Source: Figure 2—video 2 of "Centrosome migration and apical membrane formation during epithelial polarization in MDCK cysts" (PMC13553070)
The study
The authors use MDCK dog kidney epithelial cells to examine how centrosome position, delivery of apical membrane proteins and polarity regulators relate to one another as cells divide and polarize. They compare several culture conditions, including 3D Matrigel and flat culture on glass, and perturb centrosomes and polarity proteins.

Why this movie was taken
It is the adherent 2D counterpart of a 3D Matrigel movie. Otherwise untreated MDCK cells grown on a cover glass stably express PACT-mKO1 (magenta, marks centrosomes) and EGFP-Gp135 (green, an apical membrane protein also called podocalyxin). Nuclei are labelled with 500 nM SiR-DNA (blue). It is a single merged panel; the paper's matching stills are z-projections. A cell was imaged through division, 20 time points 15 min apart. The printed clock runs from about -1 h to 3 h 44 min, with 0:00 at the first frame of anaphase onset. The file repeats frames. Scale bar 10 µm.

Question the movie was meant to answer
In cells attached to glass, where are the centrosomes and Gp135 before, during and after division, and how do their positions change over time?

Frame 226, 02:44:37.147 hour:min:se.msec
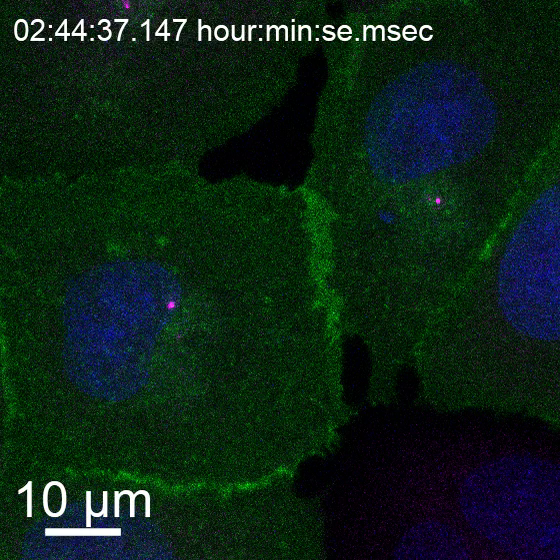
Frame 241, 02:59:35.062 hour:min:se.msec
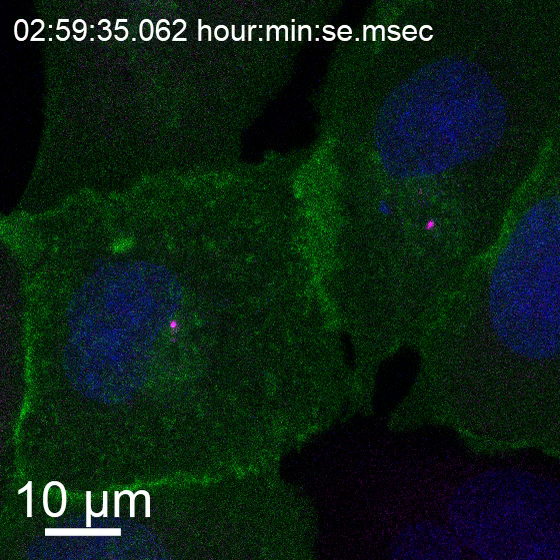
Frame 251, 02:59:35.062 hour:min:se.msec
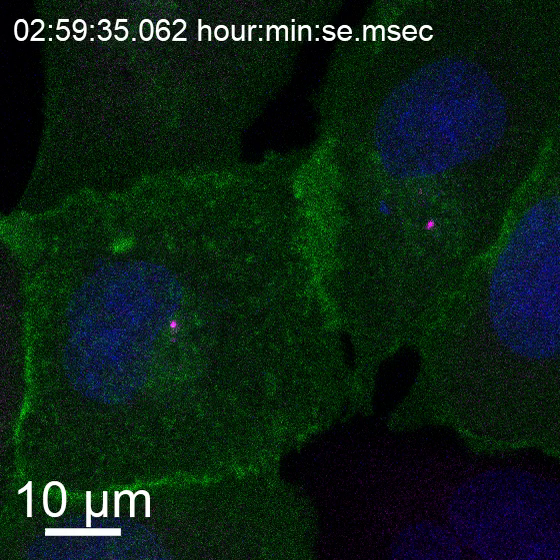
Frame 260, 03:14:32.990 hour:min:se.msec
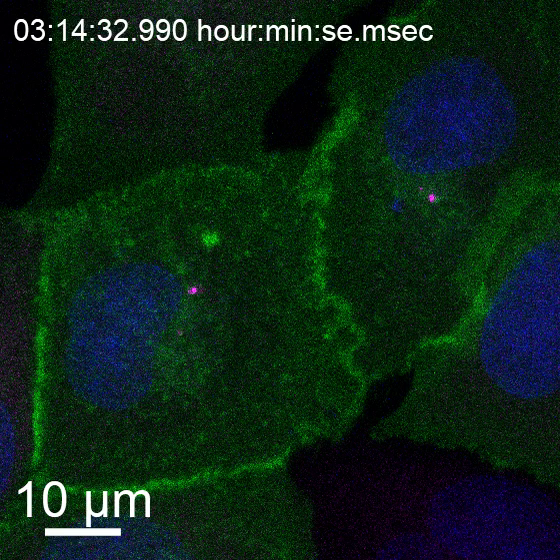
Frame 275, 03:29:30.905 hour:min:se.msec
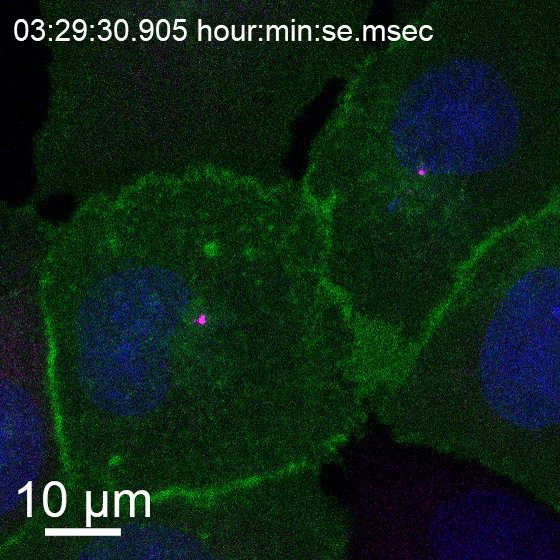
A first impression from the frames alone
The bright PACT focus roams while the faint partner stays put near the Gp135 haze. Seen: in the leading daughter the faint PACT focus stays within roughly 1-2 µm in the field from 2 h 59 min to 3 h 44 min. The bright focus swings away from the nucleus, back to its edge and away again over about 7 µm, passing the faint one. In the trailing daughter at 3 h 15 min the bright focus slides about 5 µm along the nucleus, while the faint one stays near the Gp135 haze. Established: in other cells, the mother centriole with the main microtubule array stays central after mitosis and the daughter roams. Inference: if the bright focus is the PCM-rich mother, this is the reverse pattern. The Gp135 compartment would then follow the less mobile, PACT-poor member or a Golgi-linked array. Alternatively, PACT brightness may not report centriole age. The notes describe reversible spacing but not which member moves.

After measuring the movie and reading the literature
Bright centrosome dot moves more than faint partner
In both daughters of one dividing kidney cell on glass, the brighter of two centrosome dots moved farther than its faint neighbour in all six late 15-minute steps where both could be seen, but why is untested and a differently grown cell pair in the same paper does not repeat it.

What could not be tested comes first. This film has no centrin, centriole-age, microtubule or Golgi label and no depth, and images are 15 minutes apart. So the cause of the motion, the age of each dot, and whether the faint dot is a centriole at all remain open.

What is seen: after one MDCK cell divides on glass, each of its two daughters shows a bright PACT dot and a faint companion. In all six late 15-minute steps where both are resolved (four in one daughter, two in the other), the bright dot moves farther: 2.5-5.3 µm against 0.5-1.5 µm. In the leading daughter it sweeps 6.8 µm and touches the nucleus while the faint dot stays within about 1.4 µm in each direction. Stage drift is excluded, since both dots share the images and the gap survives nuclear subtraction. The first reader's motion is therefore confirmed.

The general rule is not. The window was picked after the fact (p = 0.03), and the two cells are sisters. Early field-frame steps show no bias (2 of 7). Against my own reading, the nucleus frame favours the bright dot in 12 of 13 steps, 6 of 7 early; yet in the leading daughter's early steps the faint dot moved more by rms, and so it did in the trailing daughter relative to the haze. When the trailing pair merged, the faint dot probably moved 2.5 µm too. Early faint signals are no clearer than stray specks.

The haze link is weaker. The faint dot is nearer the haze centroid at all eight points from 165 min, but not at several earlier ones; Gp135 around the dots is nearly equal, and another box position reverses one point.

The one other film tracked, an aggregated non-dividing doublet, is not a matched control. Its lower cell goes the other way (bright farther in 6 of 25 intervals at 15-min lag) and its upper cell mildly agrees (8 of 13).

The source text I read reports random migration on glass and averages over 6 cells, without comparing two foci; its figure for this experiment was unavailable. The nearest opened paper, PMC2893098, already shows separated, mobile, nuclear-edge-following epithelial centrioles, and PMC5918241 shows reversible splitting. Only the bright-over-faint ranking in two sister cells is left. I favour ordinary transient splitting (about 65%), a PACT fragment (18%), a true rule (12%), or misassignment (5%).

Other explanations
(a) The PACT-rich centriole is regularly the more mobile one in early G1 on glass (about 12%). For: 6 of 6 late, 12 of 13 in the nucleus frame. Against: 2 sister cells, window chosen after the fact, early field 2 of 7, no clear repeat in fig6-video1, though that movie is a different condition.
(b) The faint focus is a PACT aggregate, satellite or PCM fragment held in the perinuclear compartment, and the bright focus is the whole centrosome (about 18%). For: dimness, early faint signal close to specks, bright focus lobed in the trailing cell at 105, 195 and 210 min. Against: one companion per daughter, well above specks from 165 min, which comes back to the bright focus. Needs centrin; not runnable.
(c) Misassignment or projection (about 5%). Drift is excluded because both foci share the images and the difference survives nuclear subtraction. Depth motion and identity swaps between 15-min frames are not excluded; identity rests on brightness alone.
(d) Bright = mother, hence a reversed textbook pattern: untestable here, an add-on to (a). The premise is conditional: a review reports that after telophase only the mother becomes highly dynamic, and that in fly neuroblasts the mother that shed its PCM is the mobile one.

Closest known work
Nearest opened: PMC2893098 (keyword passages). Same: in HeLa, MCF 10A and KP-7.7 daughters mother and daughter centrioles separate (90% of cells) and are highly mobile, irregularly or along the nuclear envelope. Differs: centrin marker, no ranking by PACT brightness, no Gp135.
PMC5918241 (passages). Same: repeated transient splitting and rejoining in interphase. Differs: pericentrin on both members, no brightness-mobility comparison in the passages read.
PMC10959756 (review, passages): mother highly dynamic after telophase; in fly neuroblasts the PCM-shedding mother is mobile. Differs: there the PCM-poor member moves.
Piel et al. 2000 (PMC2175166): not in the open collection, so its G1 result is from memory. PMC6318293: search result only, not opened.
Left as new: only the bright-more-than-faint ranking and the faint focus's closeness to Gp135, in 2 sister cells.

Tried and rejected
Stage drift: rejected. Splices: held frames only, small change at 251. Rule over the whole movie: field frame 8 of 13 and early 2 of 7, but nucleus frame 12 of 13, so neither clearly established nor excluded. Haze staying with the faint focus: box-dependent, ring intensity nearly equal. Repeat in fig6-video1: lower cell against, upper cell mildly for. Age from PACT brightness: unusable, bright is clipped. Not run: fig3-video1 tracking, fig6-video2 analysis (script failed), figure supplement 1 (unavailable).

